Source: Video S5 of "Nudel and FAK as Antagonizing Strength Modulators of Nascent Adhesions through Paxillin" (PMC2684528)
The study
The authors use cultured mammalian cells to ask how the proteins Nudel, paxillin and focal adhesion kinase (FAK) act in cell-substratum adhesion, membrane protrusion and migration, by knocking proteins down or overexpressing normal and mutant forms.

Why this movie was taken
It is part of a set on FAK mutants in live cells; a companion movie shows cells expressing GFP-FRNK, a FAK isoform lacking the kinase domain. Here sparse human ECV304 epithelial cells were transfected with GFP-FAK-Opn (label "GFP-Opn"), full-length FAK with two point mutations (Y180A/M183A) that remove autoinhibition by its FERM domain. The first frame is GFP fluorescence and identifies the expressing cell; untransfected cells may share the field. The remaining frames appear to be transmitted light, single panel, with a clock in minutes. Images were taken every 2 min; the caption gives 544 min of monitoring, and the last frame reads 544 min. The clock value at the start of the series is unsure. Scale bar 30 µm.

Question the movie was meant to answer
What shape do cells expressing this FAK mutant have, what protrusions do they make, and do they move, compared with any untransfected neighbours?

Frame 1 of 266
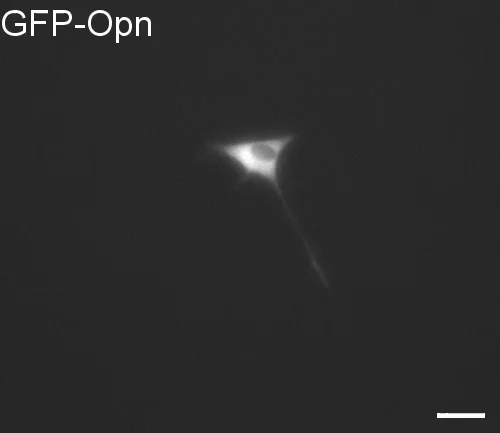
This ECV304 cell is making FAK-Opn, a focal adhesion kinase locked out of its resting state. In other work, FAK normally stays folded, its FERM domain covering the kinase domain, until integrin binding at adhesions opens it. It then autophosphorylates, recruits Src and modifies partners such as paxillin, tuning Rac and Rho and so how fast adhesions form and come apart. A crawling cell needs that turnover to push out lamellipodia in front and release its rear. With the FERM brake removed, the experiment asks what shape, protrusions and movement result.

GFP-FAK-Opn fills the cytoplasm and is much weaker over the oval nucleus; no separate adhesion spots can be made out, though wide-field light from the thick cell body could hide them. The cell is compact and three-cornered, about 45 µm across, with concave edges between its corners, which suggests a contractile cell under tension between a few anchored points. One corner extends into a straight process roughly 75 µm long and very thin, while fainter extensions leave the others. The long process could be a rear that failed to detach or an outgrowing protrusion; a single image cannot tell. No broad lamellipodium is evident, but thin sheets may be too dim here. Any untransfected neighbours are invisible in this channel.

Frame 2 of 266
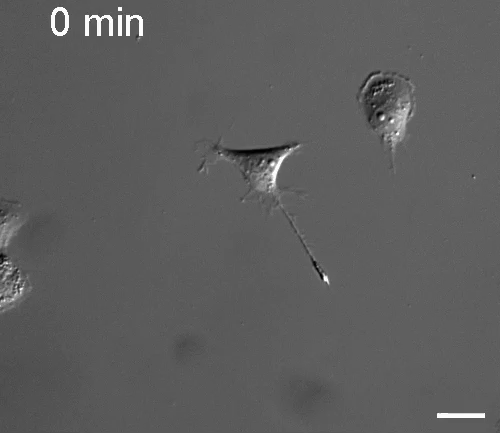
The FAK-Opn cell is held between narrow anchored corners instead of spreading behind a broad front. Transmitted light, which shows thin membrane the GFP image could miss, reveals no wide lamellipodium. Fine fibres splay from one corner, from the base and along the long process. They resemble retraction fibres, membrane left stuck where an edge withdrew, although filopodia are possible. The process ends in a thick, refractile swelling, probably cytoplasm gathered at an attached tip.

The body lies about 5–8 µm closer to that nearly stationary tip than in the GFP image, so the process is somewhat shorter. This fits contraction toward an anchor, but the delay between the two images is unknown.

The nearby cell had no detectable GFP, so it is probably untransfected. It has a broad, ruffled fan-shaped margin and a tapered tail, the polarity of a crawling cell. That contrast suggests unrestrained FAK disturbs protrusion or adhesion turnover, but actual movement must come from later frames.

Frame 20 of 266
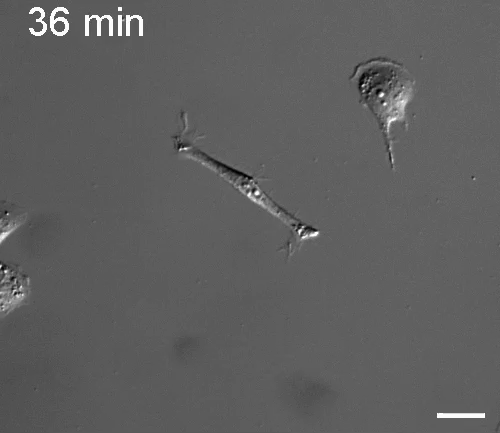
The FAK-Opn cell remodels from a three-cornered form into a spindle about 100 µm long, with active ends but no broad lamellipodium. During the first 24 min the long process retracts about 30 µm at its tip while cytoplasm from the body advances to meet it, so the thin shaft becomes a thick arm. The tip then holds its position and sprouts fine, branching protrusions. The opposite corner extends about 25 µm. The side corner holds until 28 min, then springs inward about 13 µm within 2 min as the nucleus jumps about 8 µm, and by 36 min only short fibres mark it.

Corner and tip withdrawal weaken the idea of a fixed anchor: adhesions can slide or release here, probably under actomyosin tension, and the corner's sudden recoil suggests stored tension. Extension at opposite poles, with the body shifting about 20 µm between them, looks more like competing protrusions than one stable front.

The presumed untransfected neighbour keeps one broad lamellipodium; its front advances about 8 µm while its nearly stationary tail tip leaves a longer tail, as in directional crawling.

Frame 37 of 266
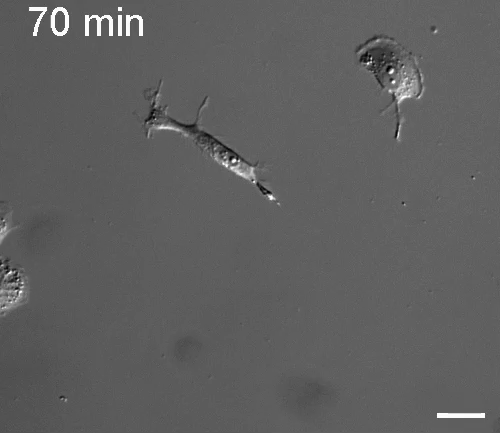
The FAK-Opn cell now crawls end-on, its branched tip leading and its opposite pole becoming the tail, so the earlier picture of evenly competing ends no longer holds. The front advances in steps, about 24 µm overall, while the rear stays attached until roughly 58 min. The cell stretches to nearly 120 µm and the cytoplasm behind the nucleus drains into a thin, beaded neck. The rear then comes in about 30 µm in 12 min, and most of the roughly 23 µm nuclear advance falls in this late phase. This fits tension building until rear adhesions yield, probably through actomyosin pull.

Unrestrained FAK therefore does not prevent adhesion release or net movement here. The front remains a small tuft of fine protrusions; a side branch near the rear appears and vanishes, and another about 20 µm long appears behind the front by 70 min.

The neighbour's nucleus advances about 16 µm behind a broad lamellipodium that now wraps one flank. Its tail shortens by 42 min, then stays pinned.

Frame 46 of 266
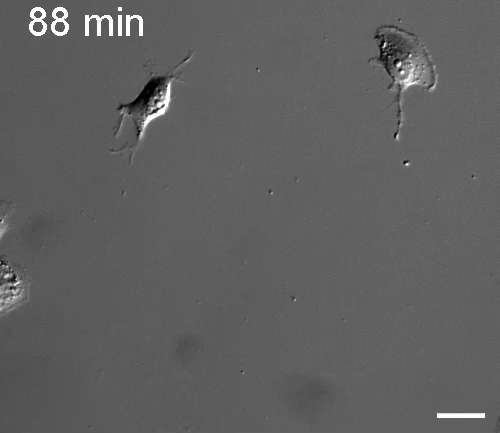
The FAK-Opn cell pulls its whole rear forward, then builds protrusions along a new axis, so its front–rear polarity does not last. The tail glides 50 µm in 12 min while keeping a similar length, so it slides over the substratum instead of staying pinned. Between 82 and 84 min it collapses into the body all at once, a further 30 µm or so in 2 min. The nucleus moves nearly 60 µm while the leading end gains only 15–20 µm, so most of this movement is contraction toward front anchors, probably actomyosin-driven, as the rear adhesions give way.

The spindle becomes a thick, compact body, and fine fibres spread from several points of its margin. By 88 min the longest processes lie roughly across the old direction of travel: a forked pair at one pole and a new process about 20 µm long at the other. Still no broad lamellipodium forms, which suggests that protrusion is poorly focused, not absent.

The neighbour advances only 6–8 µm behind one lamellipodium, stretching its pinned tail, so the mutant cell moves faster here but less steadily.

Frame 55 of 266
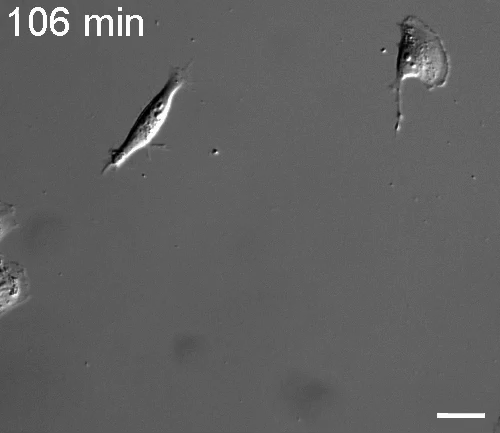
The FAK-Opn cell settles onto the new axis and becomes a spindle again, but with two active ends it goes almost nowhere. The long forks are gone or shortened by 90–94 min, and one arm fills with cytoplasm into a blunt limb with a small ruffle at its tip. The side corner is drawn in by about 102 min, while that limb pushes out roughly 14 µm between 94 and 98 min and then nearly stops. The opposite pole extends less. The cell body lengthens from about 45 to nearly 70 µm while its centre shifts only about 10 µm.

Probably one arm's adhesions hold while the corner's give way, and cortical tension then smooths the flanks. Small ruffles and fine fibres at both poles, plus short flank spikes by 106 min, suggest that actin assembly still occurs but no single front wins.

The neighbour keeps its broad lamellipodium, advances about 7–9 µm, clears its rear flank and draws its tail tip in by about 5 µm. Over this interval its steady crawling roughly matches the mutant's displacement.

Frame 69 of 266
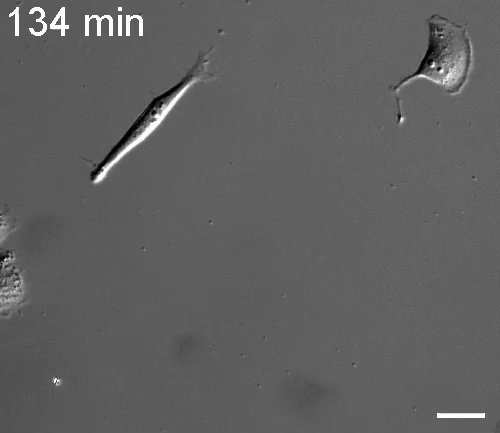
The FAK-Opn cell is stretched by two opposing ends, so it lengthens without going anywhere. The pole that carried splayed fibres at 106 min advances about 17 µm, mostly by 124 min, then becomes a blunt, nearly stationary tip. The opposite pole gains most of its roughly 15 µm after 124 min and keeps a small, branched tuft. The body grows from about 70 to 90 µm and thins, yet its nucleus shifts less than 5 µm. The ends therefore advance in turn, and neither wins. Probably adhesions at both poles hold against contractile tension, which would also straighten the flanks: thin side fibres at 106–110 min and 120 min vanish within minutes, and by 134 min the flanks are nearly bare. Protrusion persists but remains narrow.

The neighbour's lamellipodium and nucleus each advance about 15 µm. Its tail bends sharply at a point that barely moves, revealing a second attachment between the body and the tail tip. Its net movement now clearly exceeds the mutant's.

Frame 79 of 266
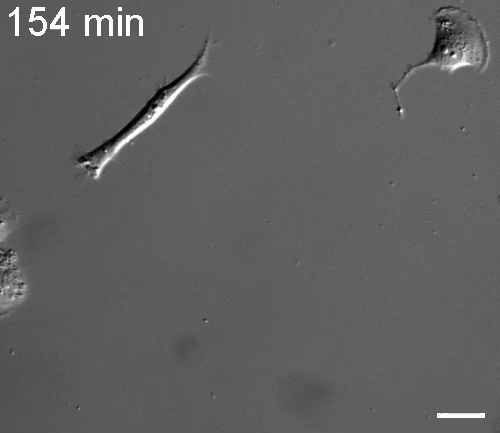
The FAK-Opn cell is still held between two active poles, and protrusion has restarted at the one that had gone blunt. From about 138 min that pole sprouts fine fibres, and by 148 min it has widened into a forked end as a lobe fills beside the old tip, which barely moves. The stall was therefore a pause, not a conversion to a tail.

Both poles also throw out thin processes that do not last. One lengthens by roughly 20 µm between 144 and 148 min at the branched pole, then shortens by about 12 µm by 154 min. Another, about 20 µm long, appears at the forked pole at 150 min and is gone by 154 min. Probably actin assembly extends them quickly but few adhesions mature enough to hold them. The nucleus shifts less than 3 µm.

The neighbour's nucleus and lamellipodium advance about 10–12 µm as one rear corner is drawn in. Its tail tip slides forward about 5 µm while the bend stays fixed, supporting a second attachment there.

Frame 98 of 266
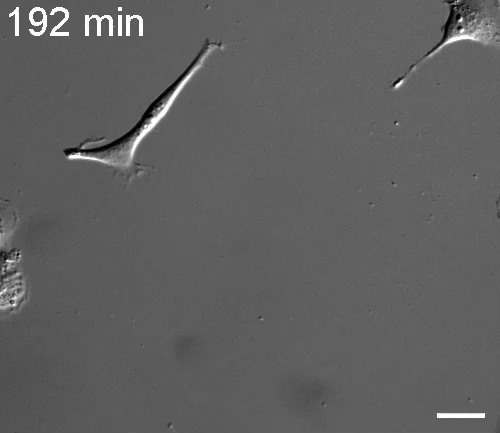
The FAK-Opn cell opens a third protrusive site instead of committing to either pole. At the pole farther from the neighbour, a thin sheet about 11–15 µm across spreads beyond the tip at 166 min and is gone by 168 min, when fine fibres stand on another side of the tip. Meanwhile the pole's second lobe disappears and a corner forms closer to the body. From 174 min this corner fills into a triangular web, with fine fibres reaching roughly 15 µm beyond it by 192 min. The pole facing the neighbour loses its fork and ends in a small, nearly stationary tuft on a thinner arm. The nucleus shifts only about 6 µm toward the web, mainly after 186 min. A sheet that lasts only minutes suggests that the mutant can start broad protrusions but does not sustain this one, probably because few adhesions there mature or signalling stays unfocused.

The neighbour's nucleus advances about 17 µm. Between 166 and 174 min its tail tip releases and glides steadily about 15 µm to the former bend, where it holds and the tail pulls straight. This strongly supports a second attachment there.

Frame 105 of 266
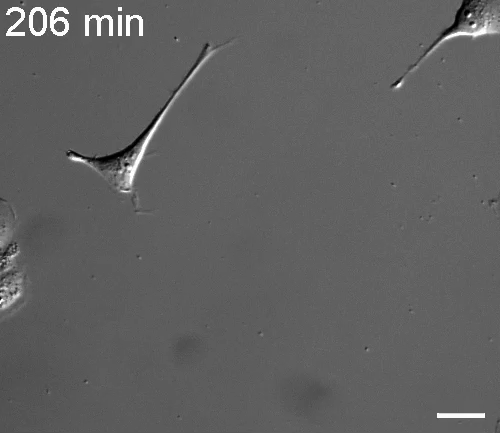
The FAK-Opn cell now moves its body into the third protrusive site. The perinuclear cytoplasm shifts about 35 µm in 14 min, mostly after 196 min, while the corner itself advances only about 16 µm. As the web fills into a thick triangular body, the arm facing the neighbour drains to a thin shaft. Both original tips stay almost in place, so the cell redistributes between anchors without releasing a rear. Probably actomyosin tension pulls the nucleus and cytoplasm toward the new attachments.

The leading corner still makes no sustained lamellipodium. Branched processes up to about 20 µm long change shape and direction within 2–4 min, consistent with rapid actin assembly but weak or short-lived adhesion. The stretched arm also grows a fine process at its tip, so it has not become a purely passive tail.

The visible part of the neighbour advances roughly 5–7 µm, stretching its pinned tail. Its front and much of its body are now out of view.

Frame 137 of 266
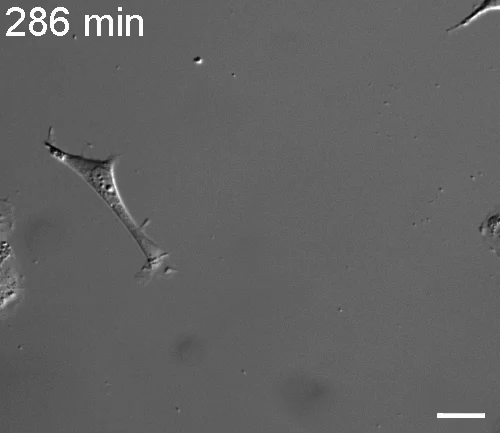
The FAK-Opn cell turns the arm that faced the neighbour into a tail and loses it, resolving the three-way pull into a two-ended spindle. Its third protrusive site advances about 30 µm by 238 min, stalls until 260 min, then gains about 15 µm more. The pole farther from the neighbour extends about 15 µm between 228 and 238 min. Meanwhile the old arm thins into a beaded shaft still about 75–80 µm long at 268 min; in other work, membrane tubes form such beads when their tension changes rapidly (PMC11473597). The series then skips to 286 min, when only a short corner remains, so the loss itself is not recorded. A refractile body sits where the arm's tip lay at 268 min, so the shaft probably broke and left an anchored tip behind.

The nucleus shifts about 18 µm overall, first toward the third site and then back toward the other pole. It moves only about 5 µm across the gap, so shedding the tail produces little travel while two poles still compete. Small sheets appear at the advancing end, but no broad lamellipodium.

The neighbour's tail advances about 15 µm, pauses from 228 to 260 min, then moves another 30 µm as its body leaves view, resembling the cyclic rear release of sustained crawling.

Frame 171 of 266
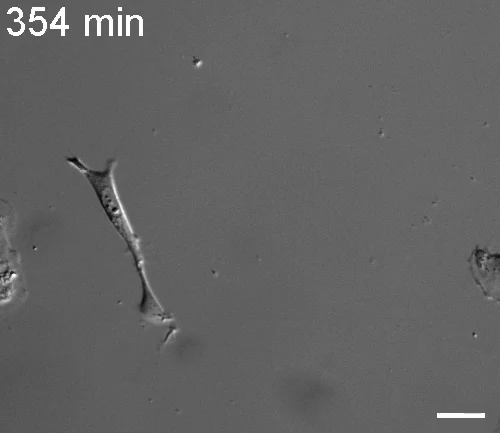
The FAK-Opn cell now favours one end, but its rear follows slowly, so the cell stretches more than it travels. The pole that bore small sheets at 286 min advances about 35 µm, more than half of it by 308 min, and then slows. The nucleus hardly moves until about 320 min and ends roughly 13 µm farther forward. At the rear, the opposite pole retracts about 15 µm, while the corner left by the old arm stays pinned. The margin between these two points becomes more deeply notched, which suggests contractile tension between adhesions of unequal strength.

The cell lengthens from about 100 to 115 µm, and its forward shaft thins. A ruffled sheet around 12–15 µm across at the leading tip at 342 min has narrowed by 354 min to a small web with a forked process. The mutant can therefore make sheets but still does not sustain a broad lamellipodium here. Short flank processes also fail to persist.

The original neighbour leaves view by 298 min, ending the direct comparison.

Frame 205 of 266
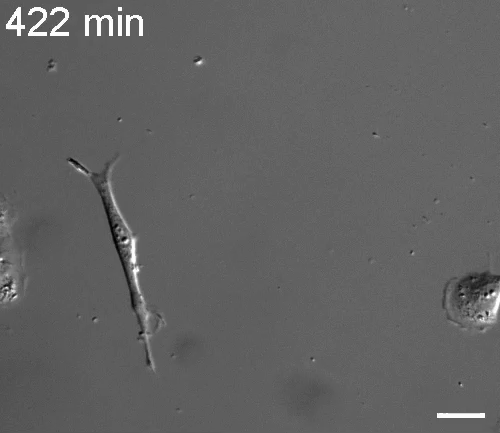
The FAK-Opn cell stretches further, to about 140 µm, because its front advances while both rear points stay attached. By 366 min the leading web has become a blunt, ruffled tip roughly 20 µm farther on, along the path of its earlier process; the tip then gains only about 10 µm more. Behind it the shaft drains to a thin strand by 400 min, and the nucleus stays put.

From about 402 min the nucleus starts forward as a shoulder swells ahead of it. By 410 min the shoulder carries a branched side process and the shaft kinks, as if a new front were competing. Between 414 and 416 min the shoulder collapses and cytoplasm refills the shaft; by 422 min the nucleus has advanced about 18 µm in all. Probably the side adhesions failed and actomyosin tension pulled the body toward the older front, leaving thinner rear arms. A small curled sheet near that front is again narrow.

A cell of unknown GFP status, already showing at the field edge, advances about 17 µm behind a broad, thin margin, a form the mutant still does not sustain.

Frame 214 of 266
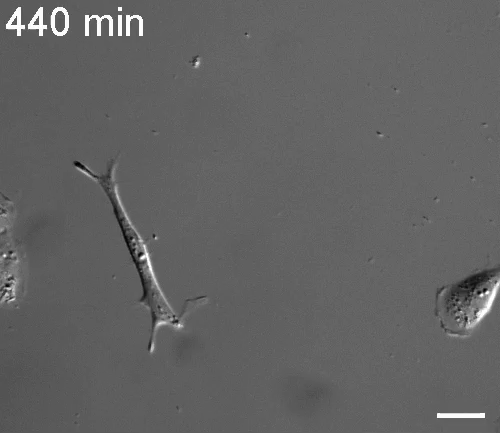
The FAK-Opn cell turns its front sideways: the small curled sheet beside the leading tip becomes a new protrusive corner, while the old tip becomes a dwindling arm. By 426 min the sheet has given way to branched processes, and from 430 min cytoplasm fills behind them into a triangular corner about 20 µm off the former shaft. The old tip draws back roughly 12 µm. Probably new adhesions at the corner now hold better than those at the tip, so actomyosin tension pulls the cell toward the corner. The nucleus advances about 15 µm, yet the two rear arms stay mostly attached, with only one shortening or sliding by about 5 µm.

The corner's processes rearrange within 2–4 min, from a fork to a compact tuft to a bent process over 20 µm long, so a site can persist while its individual protrusions do not. No broad lamellipodium follows.

The farther of two cells at the field edges, GFP status unknown, advances about 5 µm behind a broad, thin margin as its flank narrows.

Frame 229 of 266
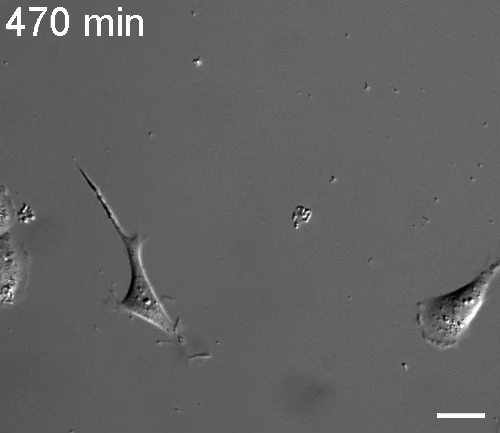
The FAK-Opn cell drains its rear into a thin tail as the body travels toward the front. The nucleus advances steadily, about 30 µm in 30 min, although the front cytoplasm gains only about 6–8 µm and the main rear tip barely moves. The other rear arm is lost between 454 and 460 min, leaving one finely beaded shaft about 55 µm long. The cell is probably being pulled by actomyosin tension toward holding front adhesions, while one rear adhesion resists.

The old front tip shortens after 454 min, still stands at 460 min and is absorbed by 462 min. Meanwhile fine spikes appear along the nearby flank, and a corner there fills out, making the body triangular. At the front, processes bend, branch and are replaced within minutes; one piece now lies about 15 µm beyond the cell, either torn off or joined by membrane too thin to see. Protrusion stays vigorous but narrow.

The farther edge cell, GFP status unknown, advances its broad margin about 12 µm as its rear narrows.

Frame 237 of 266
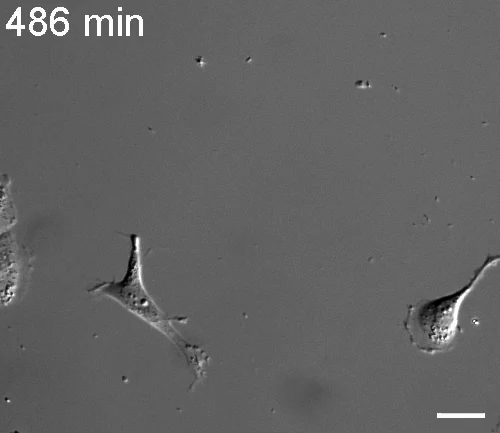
The FAK-Opn cell loses its long tail in one abrupt release, but the recoil does not carry the body forward. The tail tip creeps about 5 µm by 476 min, then collapses roughly 45 µm in the next 2 min, leaving a refractile bundle that is absorbed by 484 min. The retraction stops at the rear shoulder, which stays put and becomes the new rear tip, so a second attachment probably held there. The nucleus moves no more than about 3 µm, suggesting that the taut tail gave way under stored tension while other adhesions kept the body in place.

The flank corner meanwhile extends a process roughly 20 µm outward, making three poles again. By 472 min the front connects with the seemingly separate piece, favouring membrane too thin to see over a torn fragment. Cytoplasm then advances about 15 µm, ending in a small, irregular sheet.

The edge cell of unknown GFP status advances its broad margin about 7 µm as its rear thins into a tail.

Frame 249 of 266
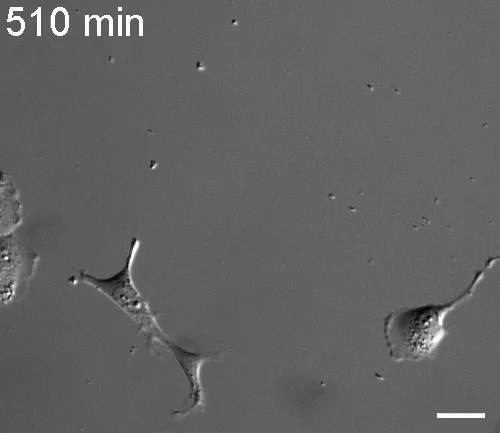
The FAK-Opn cell is pulled in three directions again, so its ends extend while its body goes almost nowhere. The front gains roughly 15 µm and the flank corner about 10 µm in the opposite direction. The rear tip barely moves, and the nucleus shifts only about 4 µm, away from the front. The margin between the rear and flank arms bows inward more deeply, as expected if contractile tension pulls between holding adhesions.

A single thin process growing from the neck behind the front reaches more than 30 µm by 488 min, shrinks to a stub of about 10 µm by 492 min and is gone by 494 min, probably because few adhesions formed to hold it. The front then fills into a web, which by 510 min has its own side corner and process, joined to the body by a narrowed neck. The leading region is itself splitting into rival poles.

The farther edge cell, GFP status unknown, advances steadily, its broad margin by about 13 µm and its body by about 10 µm, stretching a pinned tail into a thin, beaded strand.

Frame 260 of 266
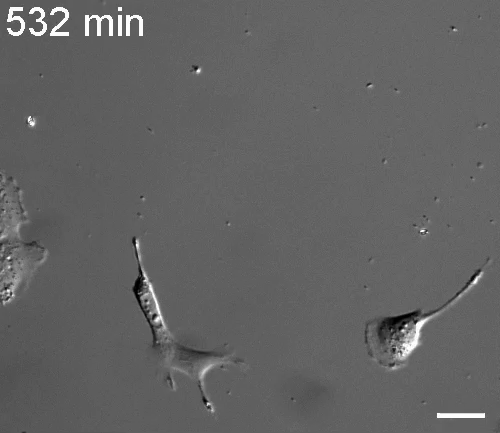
The FAK-Opn cell breaks its three-way pull by losing the flank arm soon after that arm touches another cell. The arm sends out a fine process about 20 µm long, which meets a lobe of the opposite edge cell at 526 min and nearly spans the gap at 528 min. The part of that cell in view showed no detectable GFP at the start, so it is probably untransfected. By 530 min the process has pulled back about 10 µm, and by 532 min the whole arm has been absorbed while the lobe holds its place. The nucleus, almost still until 530 min, jumps about 10 µm in the next 2 min and lies in a straight spindle between the unmoved rear tip and the front. Contact may have triggered the retraction: in colliding neural crest cells, Src and FAK drive loss of matrix adhesions near the contact (PMC5988567). Adhesion failure under actomyosin tension alone would look the same.

The front meanwhile spreads into a thin web with three narrow processes, its concave edges suggesting membrane stretched between anchors and not a single lamellipodium.

The farther edge cell, GFP status unknown, advances its broad margin about 12 µm. Its tail tip slides into view by 518 min and the tail straightens, later drawing out a fine trailing thread, which fits stepwise rear release behind a stable front.

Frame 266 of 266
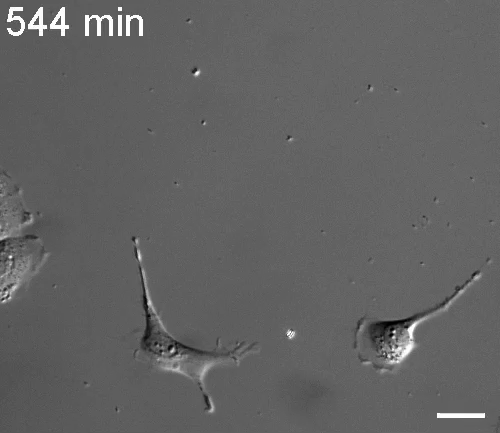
The FAK-Opn cell moves its nucleus and cytoplasm into the anchored front web, repeating the step by which it has travelled before: reach first, pull the body in later. The nucleus advances about 20 µm, mostly by 540 min, and becomes rounder as the spindle opens into a triangular body. The rear tip does not move, so its arm drains into a shaft roughly twice as long. Actomyosin tension probably pulls the body toward the better-held front while the rear adhesion resists.

The web loses its shortest process, which folds into the margin by 536 min; the longer one stays attached, and the leading arm keeps swapping fine branches, reaching about 10 µm farther. No broad lamellipodium forms.

The farther edge cell, GFP status unknown, advances its broad margin about 6 µm against a pinned tail. In this movie, then, unrestrained FAK does not abolish protrusion, adhesion release or migration. It accompanies narrow, shifting fronts and intermittent travel, though one mutant cell cannot establish cause.

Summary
Crawling couples actin-driven protrusion, new adhesion, actomyosin contraction and rear release. FAK normally helps tune adhesion turnover; in FAK-Opn the FERM brake is removed. The expressing cell remains spindle-shaped or three- to four-cornered, with narrow, branched protrusions. It crawls end-on until about 70 min, draws in its whole rear by 84 min, then reorients. From 106 to 192 min its poles compete and the nucleus moves little, until cytoplasm shifts about 35 µm into a third site by 206 min. It loses one arm in an unrecorded gap between 268 and 286 min, probably leaving the arm's tip behind, stretches to about 140 µm by 400 min, and advances in steps through changing fronts. Its long tail collapses between 476 and 478 min; a flank arm touches an edge cell at 526 min and is lost by 532 min, and most of the nucleus's final move into the front web is done by 540 min. Net displacement from the GFP image is about 135 µm. The GFP-negative neighbour crawls behind one broad lamellipodium with stepwise tail release. Tension and adhesion strength are inferred, not measured.

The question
The movie answers this clearly for one cell's shape and movement, but only partly for the mutant's effect. The FAK-Opn cell is narrow and angular, makes several branched processes and brief small sheets, and moves intermittently with changing polarity (frames 2, 46, 105, 171, 229, 266). The presumed untransfected neighbour keeps a broad lamellipodium (frames 2–105) and outpaces it during pole competition (frames 55–98). Yet the mutant is faster between frames 37 and 46, so the lasting difference is persistence more than the ability to move. In the companion movies, the vector-control cell of Video S1 mostly keeps a broad lamellipodium and travels about 250 µm net in 476 min, while the GFP-FRNK cell of Video S6 is also narrow but shifts only about 30 µm in 544 min; the FAK-Opn cell shares FRNK's narrow form but moves farther. With one expressing cell per movie, no wild-type FAK control, and unknown GFP status for the later right-hand edge cell, cause remains unproven.

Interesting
1. Reach and body transport are separated in time. Extensions often precede nuclear shifts (196–206, 402–422, 530–540 min). Tension may accumulate until one adhesion fails; the last shift follows contact with a probably untransfected cell, so contact-triggered retraction is also possible. The timing is clear, the mechanism moderately likely. Traction-force microscopy with labelled paxillin, or mild myosin inhibition, would test it.

2. The tail collapses about 45 µm in 2 min while the nucleus moves no more than 3 µm, and retraction stops at a rear shoulder. A second adhesion probably shields the body from recoil; the neighbour's tail tip, which glides in over 166–174 min and stops at its former bend, suggests the same. Confidence is fairly high. TIRF imaging of adhesions, or laser-cutting the tail on either side of the shoulder, could test it.

3. The mutant makes small sheets that vanish or narrow within minutes (about 166–168 and 342–354 min). Sheet assembly may be intact but poorly stabilised, through unfocused Rac activity or immature adhesions. Confidence is low. A Rac biosensor with labelled actin and paxillin, or local photoactivation of Rac, would distinguish these.

